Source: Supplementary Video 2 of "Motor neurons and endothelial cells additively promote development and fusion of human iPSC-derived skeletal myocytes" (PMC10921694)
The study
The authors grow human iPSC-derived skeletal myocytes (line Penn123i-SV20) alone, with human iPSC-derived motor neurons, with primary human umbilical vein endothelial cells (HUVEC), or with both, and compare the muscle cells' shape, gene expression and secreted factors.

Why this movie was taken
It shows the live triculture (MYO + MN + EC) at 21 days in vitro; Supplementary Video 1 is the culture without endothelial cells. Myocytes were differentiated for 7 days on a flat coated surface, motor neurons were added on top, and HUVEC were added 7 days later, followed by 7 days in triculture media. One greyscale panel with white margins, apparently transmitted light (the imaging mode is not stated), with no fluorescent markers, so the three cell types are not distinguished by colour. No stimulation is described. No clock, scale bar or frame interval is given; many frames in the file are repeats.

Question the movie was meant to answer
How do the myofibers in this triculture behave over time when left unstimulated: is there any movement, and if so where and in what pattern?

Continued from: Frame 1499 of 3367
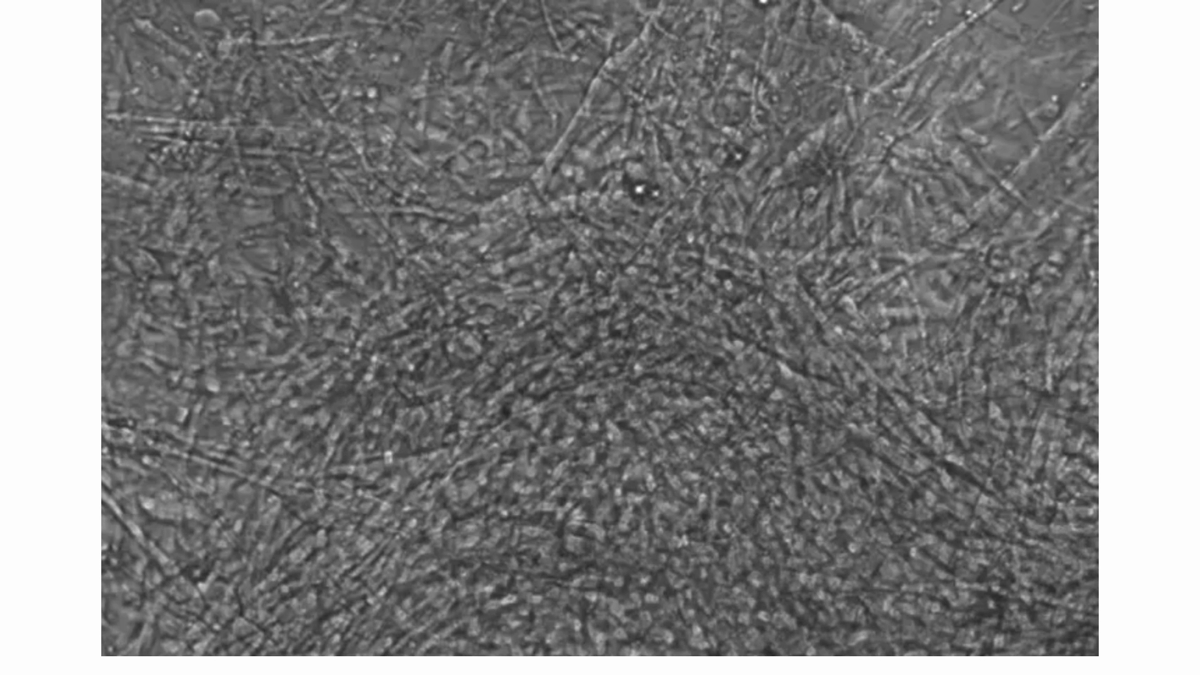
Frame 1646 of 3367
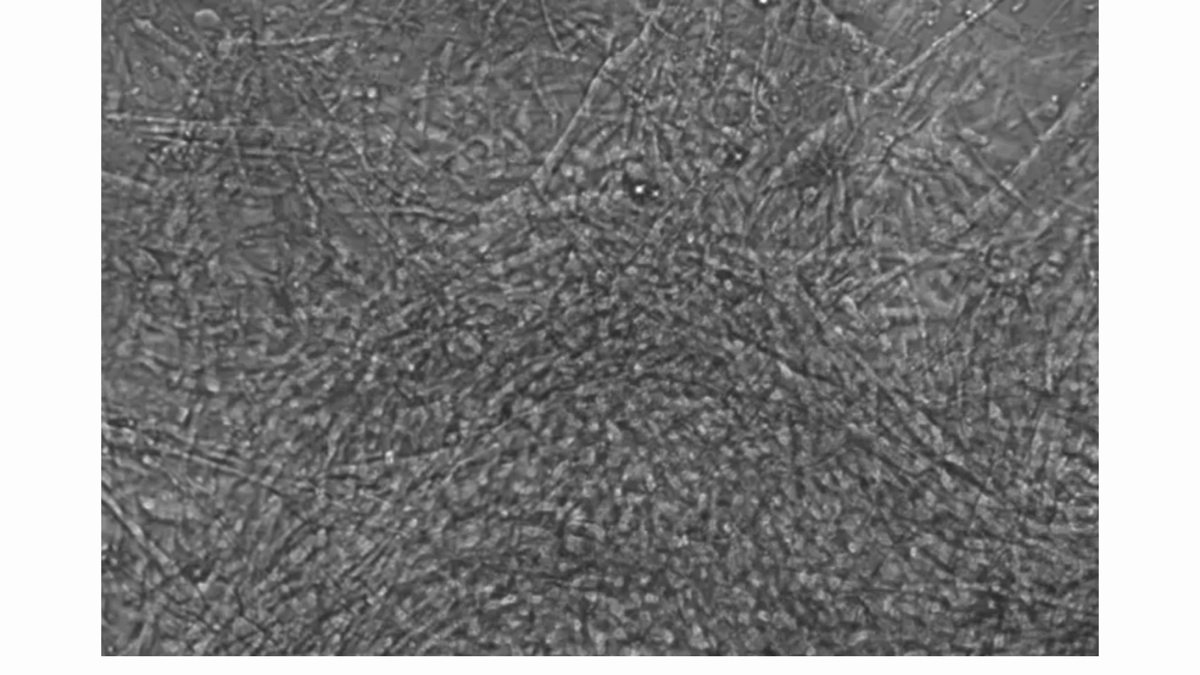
The left-hand bundle contracts three more times and is starting a fourth beat as the interval ends, while the right-hand limb of the arc stays still. On that right flank the bright wedge-shaped cell body, the dark gap between neighbouring fibers and the small rounded cells beside it keep their spacing throughout.

The contrast between the two limbs is informative, because both contain parallel elongated cells. The right-hand cells may be less mature myotubes, may not be excited, may be held nearly isometric, or may not be muscle at all; shape cannot decide. Their stillness also serves as an internal reference: a moving stage or a change of focus would shift both limbs. Alignment alone is thus not enough to make the sheet contract as one unit, and the thick process at the sparser edge is again at rest.

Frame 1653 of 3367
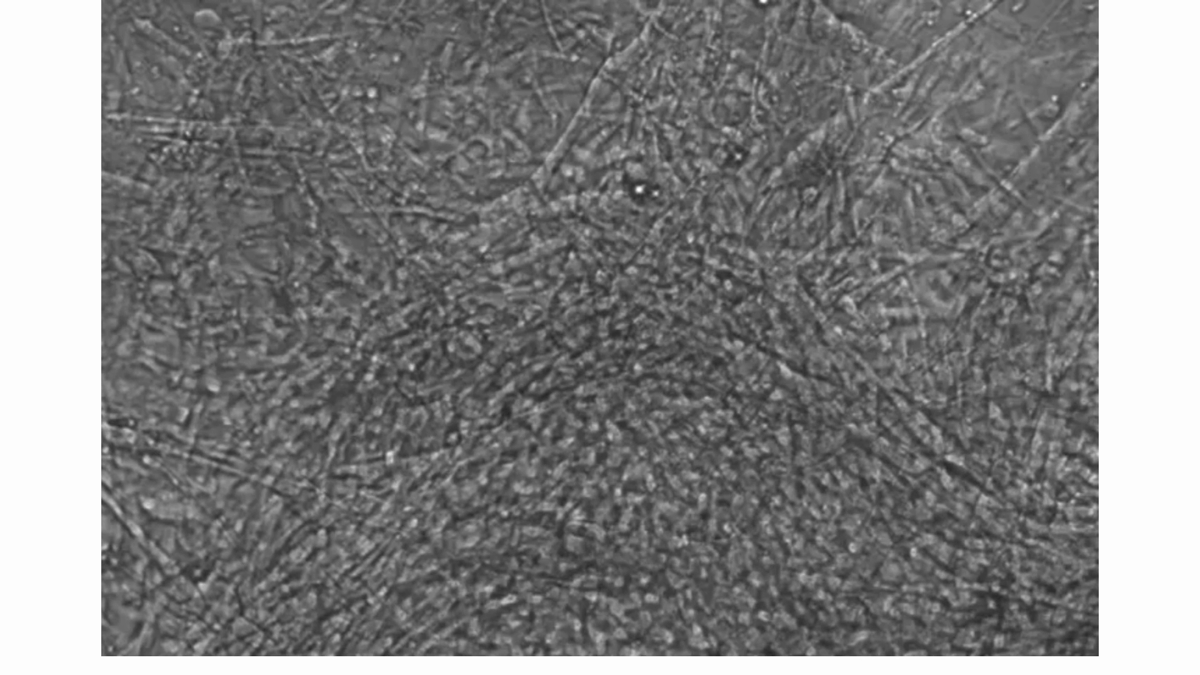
The left-hand bundle is in the fast phase of a twitch. Its fibers, with the small bright body on the slender process, complete an inward jump along their axis toward the central mass within these few frames. The thick process at the sparser edge and the right-hand limb do not move.

Many structures also look crisper at once because the image is refreshed at about this moment, but the refresh does not explain a displacement confined to one limb and directed along its fibers. Shortening this quick compared with the later slide back fits rapid calcium release and slower reuptake. It remains one more beat of the local rhythm, with no sign that neighbouring regions have been recruited.

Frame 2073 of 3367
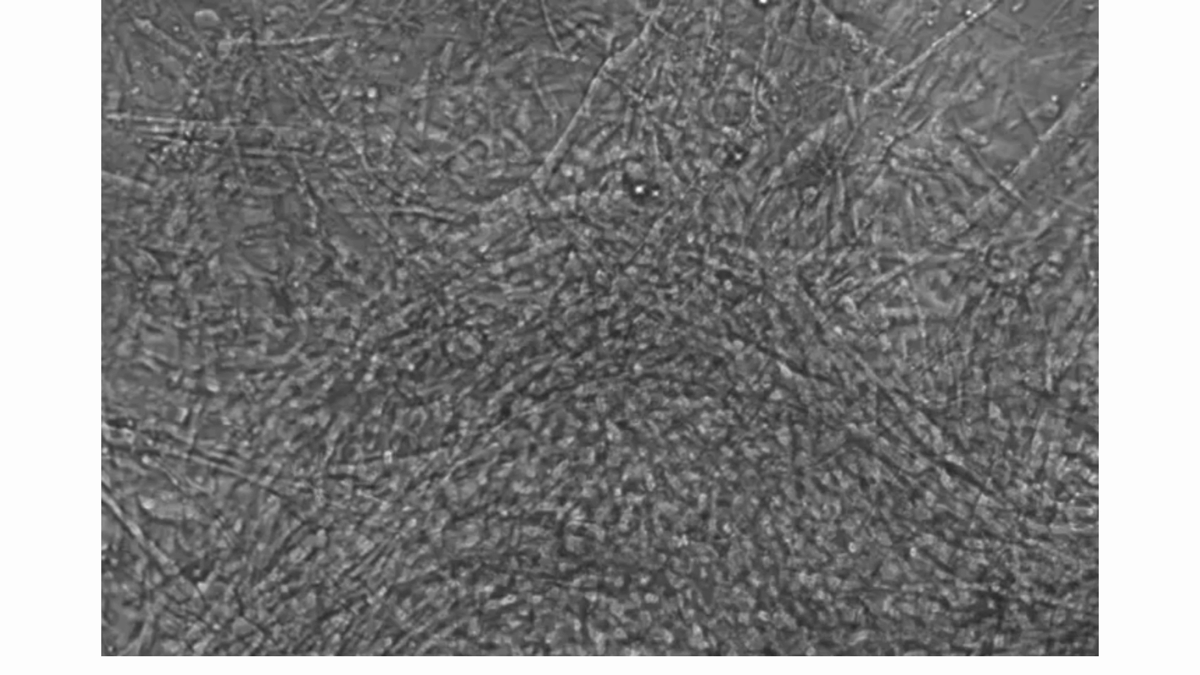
The left-hand bundle keeps beating, nine times in this interval, and is relaxed again at frame 2073. The thick process at the sparser edge, silent for about 850 frames, contracts once from about frame 1735, starting to let go by about 1770 and returning to length over roughly the next hundred frames. It again shortens from both ends, and the cells around its lower end are drawn upward with it.

This isolated contraction happens to start just as the bundle begins a beat, but earlier ones began at other points of the bundle's cycle, so the overlap is probably chance. A regular beater and a sporadic neighbour side by side suggest different levels of excitability, or different motor neuron inputs, within the same medium. Despite the repeated pulling, the sheet returns to the same arrangement, so adhesion and elastic recoil restore each fiber after it relaxes.

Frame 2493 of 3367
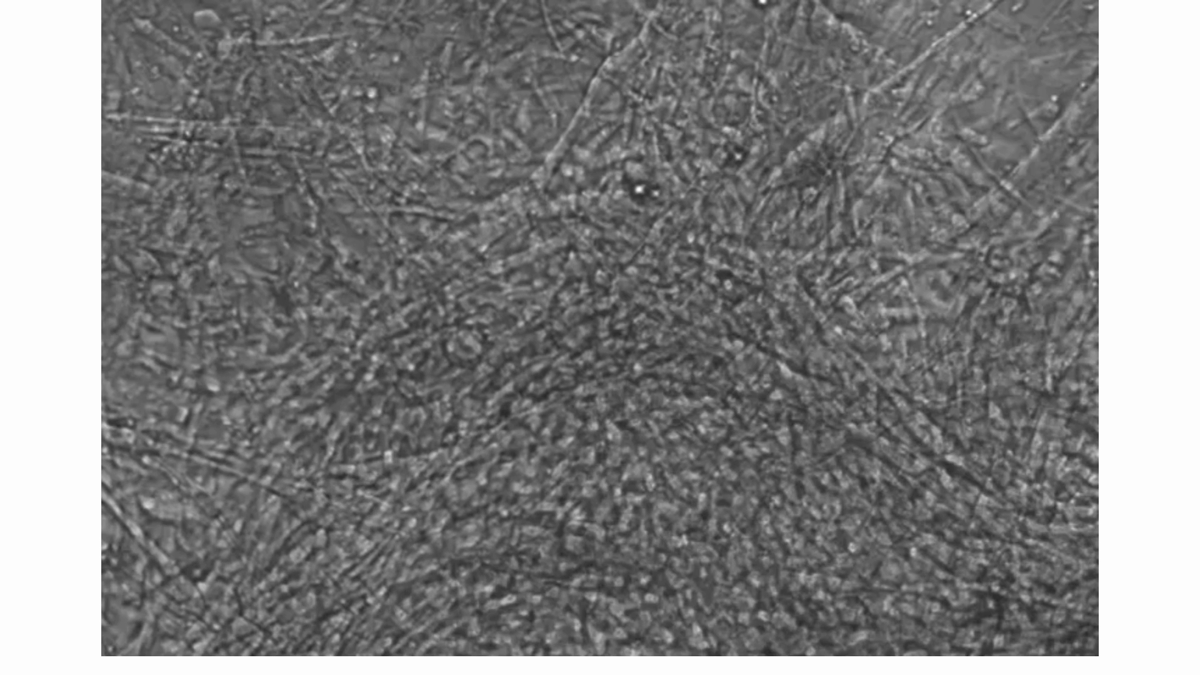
The thick process at the sparser edge becomes active again, contracting at about frame 2293 and at about frame 2461. The first is held for about 50 frames; the second is shorter and is still fading at frame 2493. Each time its two ends draw toward each other, and the cells attached near its lower end are pulled up, while the right-hand limb stays still.

The left-hand bundle beats ten times in the same interval without losing its pace. The third patch, higher on that limb, also keeps contracting, about every 70 to 80 frames. The three rhythms differ, so the fibers are not behaving as one electrically coupled sheet. Two contractions of the thick process less than 200 frames apart, after one in the previous 1,400, show a change in its own excitability or in the input reaching it, not a change in the whole culture.

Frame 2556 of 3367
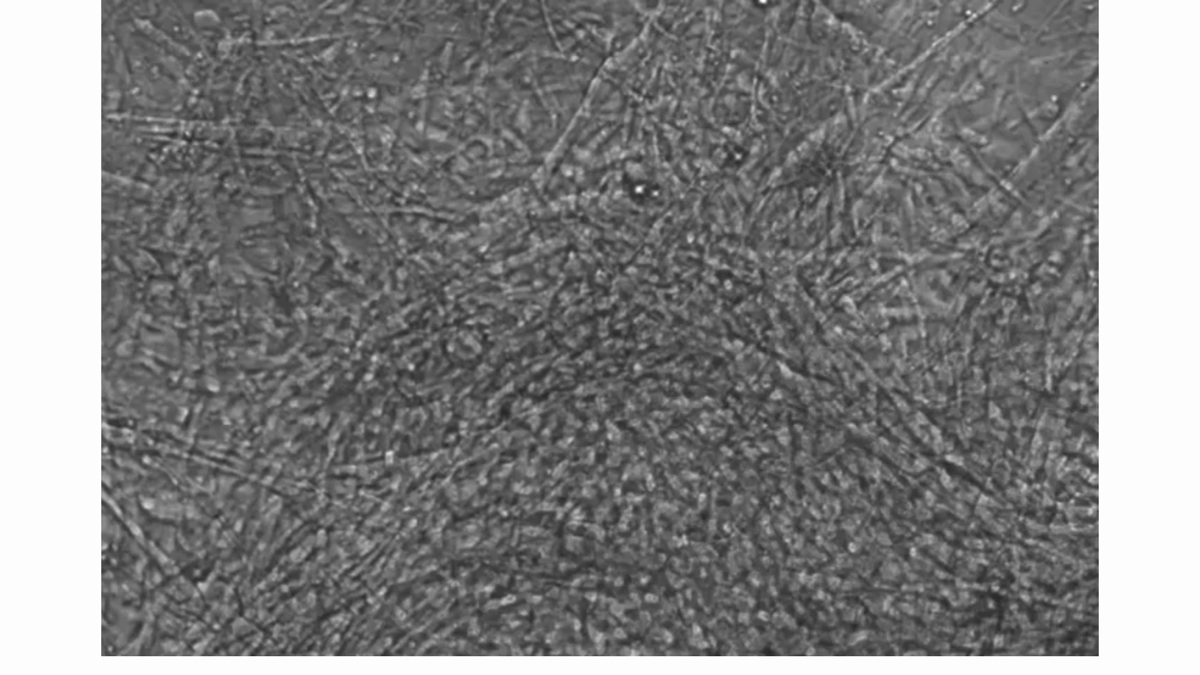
The thick process at the sparser edge finishes relaxing from its last contraction, easing back to its resting course while the left-hand bundle makes one complete beat and begins another. At frame 2556 the bundle is shortened again, with the small bright body drawn inward along its process.

The thick process thus takes longer to return to length than a whole cycle of the bundle. Slow calcium reuptake, slowly detaching cross-bridges, or slow elastic recoil of the cells it pulled could each cause this, and the movie cannot separate them. The right-hand limb remains still, so the movement stays confined to the same sites as before.

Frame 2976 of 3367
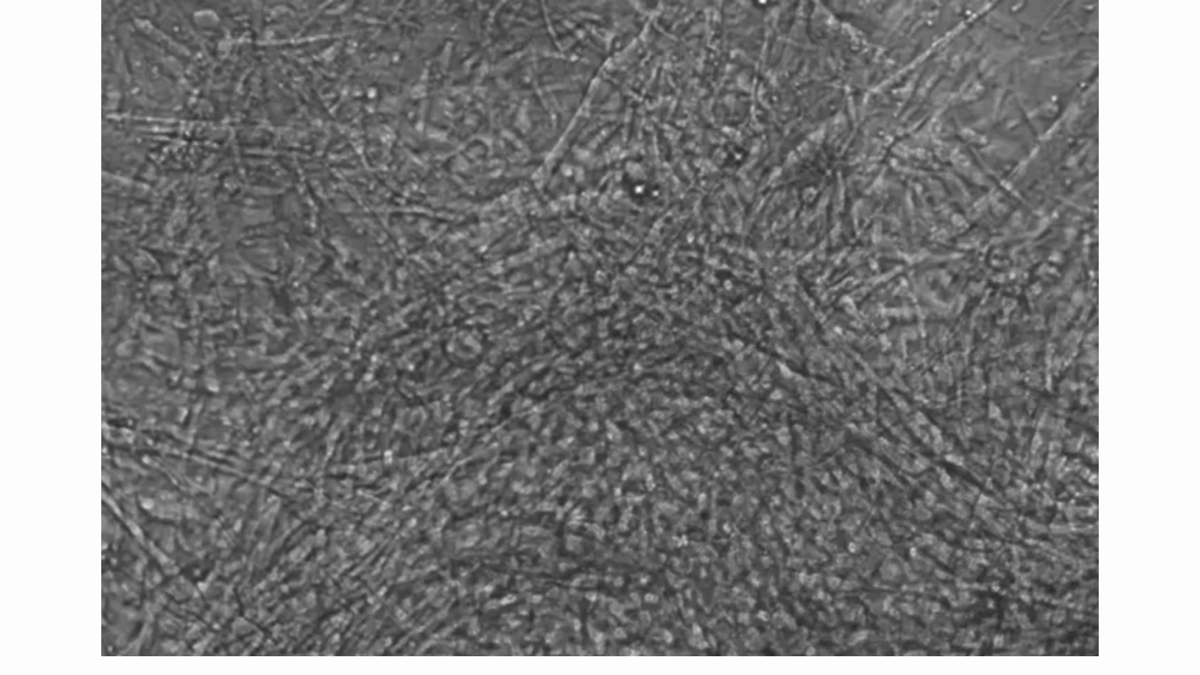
The left-hand bundle beats nine more times and the thick process at the sparser edge contracts twice, at about frames 2635 and 2881. The small bright body shifts along its process in time with the bundle; these small reversing movements are the beats themselves, since the neighbouring fibers of that limb go the same way.

The thick process holds each shortening for about 40 frames and relaxes slowly. Its contractions still come at irregular intervals and at varying points in the bundle's cycle, which again suggests separate triggers. The right-hand limb and the other straight processes at the edge do not follow. In other co-cultures, blocking acetylcholine receptors stops spontaneous myotube contractions (PMC7599749), which shows that nerve input can drive such activity; no such test is part of this movie, so its trigger stays open.

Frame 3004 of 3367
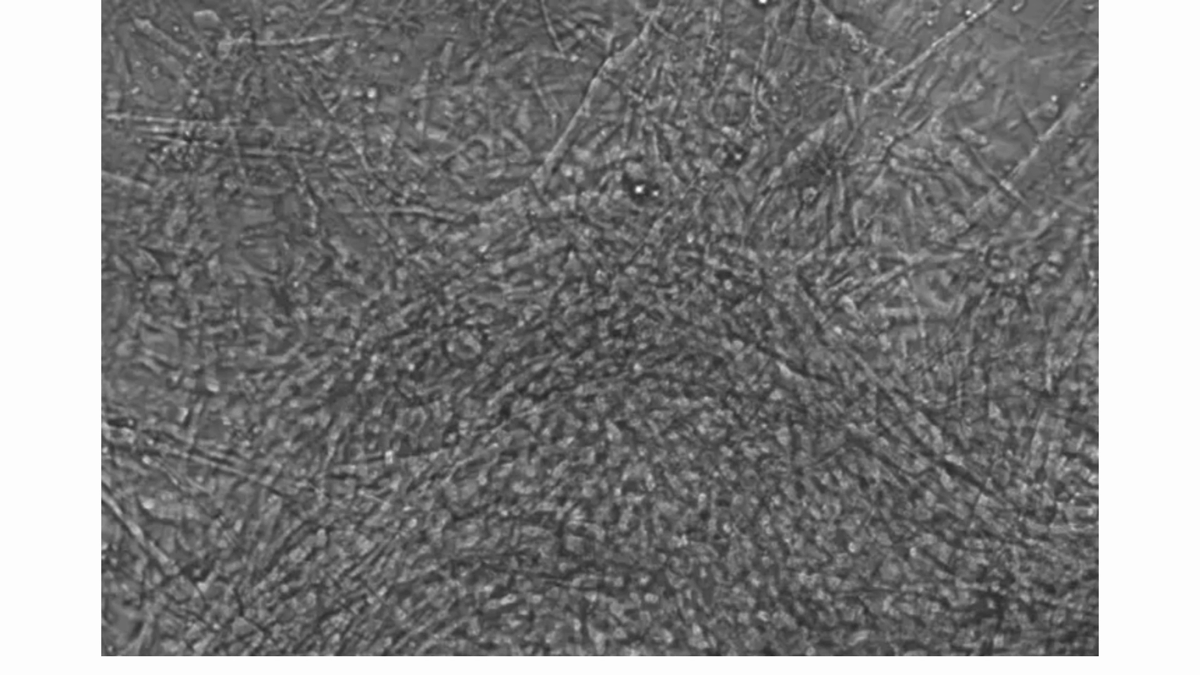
The left-hand bundle makes one whole beat in this short interval. Its fibers jump inward near frame 2986, hold for about ten frames, and are sliding back outward at frame 3004, taking the small bright body out and back with them. Edges sharpen near the end because the image is refreshed, but the outward slide is already under way and continues after it.

An out-and-back movement confined to one limb is the mechanical signature of a twitch followed by relaxation. The thick process at the sparser edge stays near its resting length, so this beat belongs to the bundle alone.

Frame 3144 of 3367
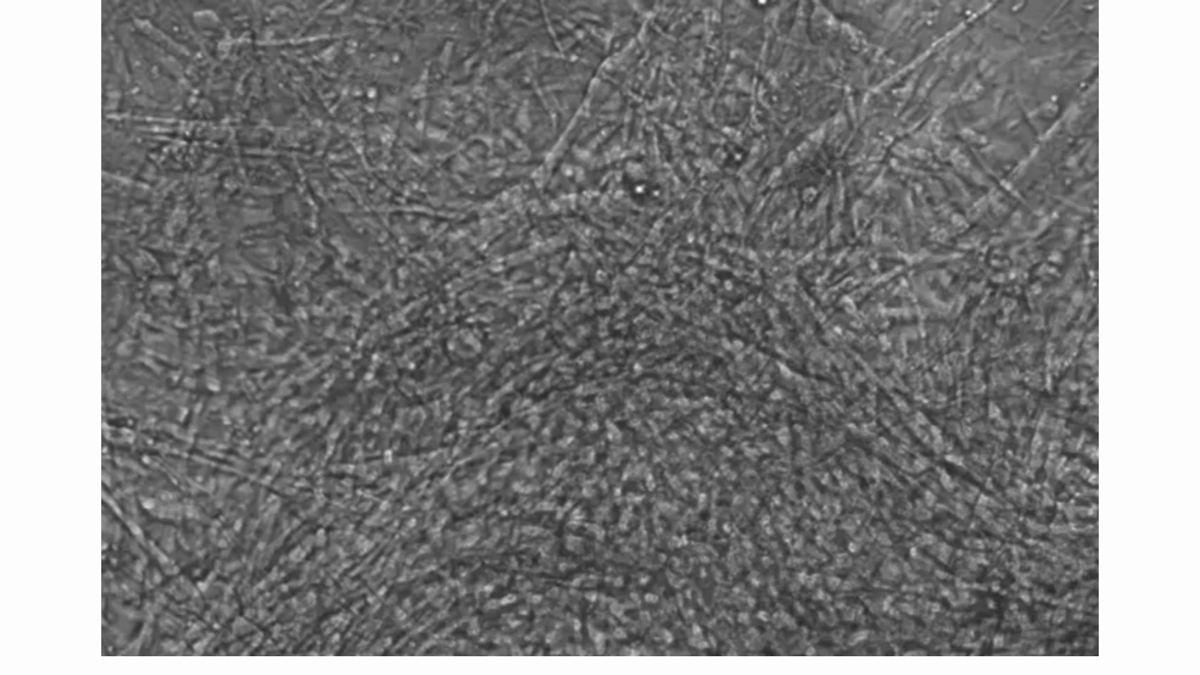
The thick process at the sparser edge is contracting more often. It shortens at about frame 3043, relaxes only in part over the next 50 to 80 frames, and shortens again at about frame 3127, staying short at frame 3144. Less than 100 frames separate these two contractions, and the second begins before the fiber has fully returned to length. Its upper end and the cells at its lower end again draw toward each other.

The left-hand bundle beats three times and has relaxed by frame 3144, so the faster activity of the thick process is not matched by a change in the bundle's pace. More frequent firing of that one fiber, by its own membrane or by its nerve input, is the simplest reading. The right-hand limb stays still.

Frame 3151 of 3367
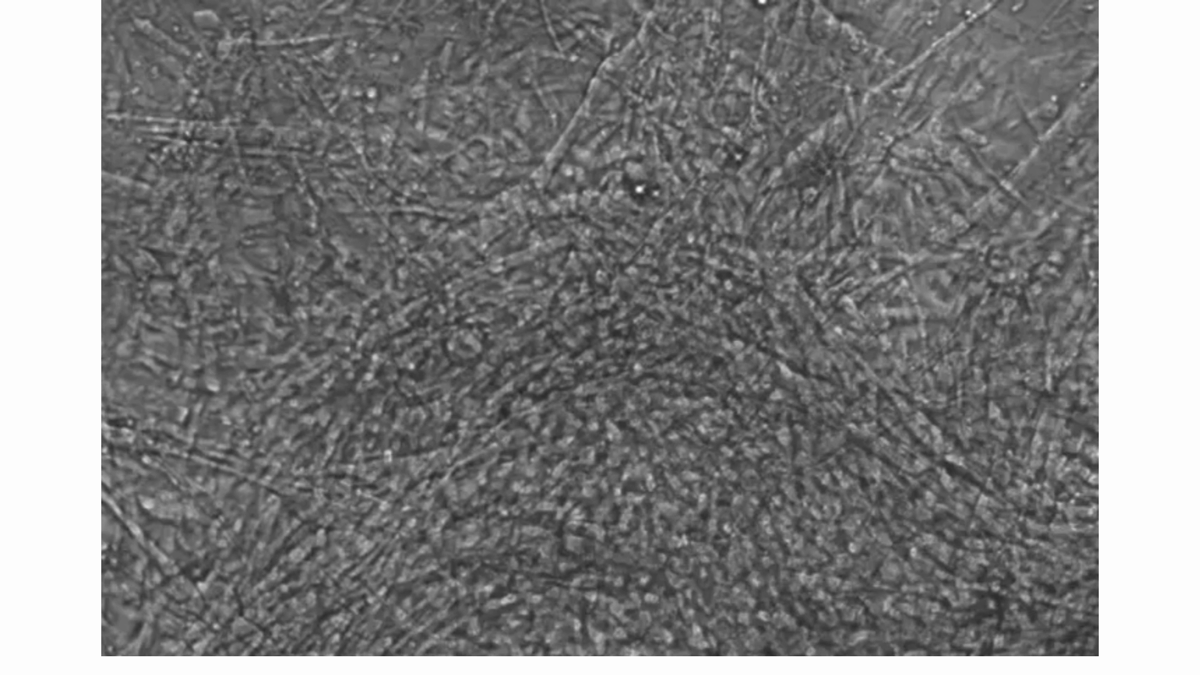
The thick process at the sparser edge is held short through these few frames, with its upper end and the cells near its lower end still drawn toward each other. The left-hand bundle is in its relaxed position, between beats, so the two sites are in opposite states at the same moment.

Cell edges across the crowded region sharpen together without a shared displacement, which is an image refresh and not a contraction. A similar refresh recurs about every 150 frames, but the bundle's beats recur about every 43 frames and move only one limb, so they cannot be produced by it. Keeping the thick process short while nothing else pulls requires cross-bridges to go on cycling, probably because its calcium is still raised.

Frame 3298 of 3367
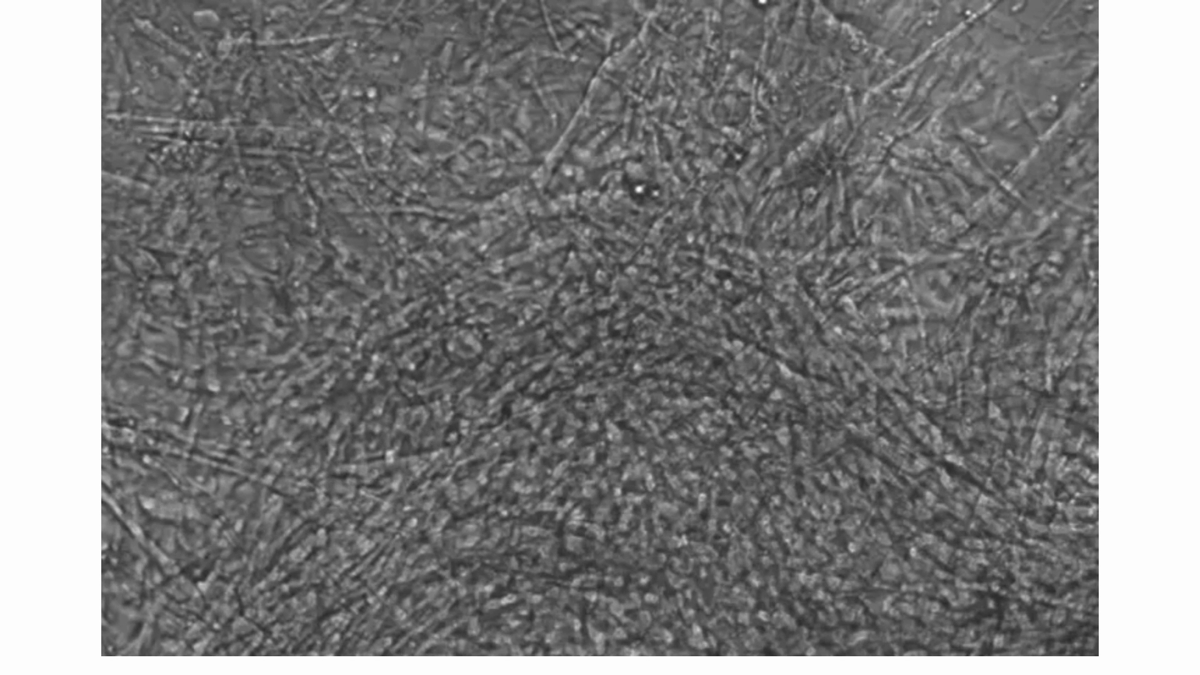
The thick process at the sparser edge releases its long contraction after about frame 3180, rests briefly, and shortens again at about frame 3259. It is still largely shortened at frame 3298. The left-hand bundle makes three full beats in the same time and is moving inward on a fourth as the interval ends.

The thick process now contracts about as soon as it has recovered, whereas earlier it could rest for several hundred frames. Its rate has changed while the bundle's has hardly changed, which supports separate control of the two. The dark gap below the rounded cell deepens and fades, but contrast at one gap is weaker evidence than the movement of whole patches along their fibers. The right-hand limb still shows no pull, so activity remains confined to a few sites on the left and at the edge.

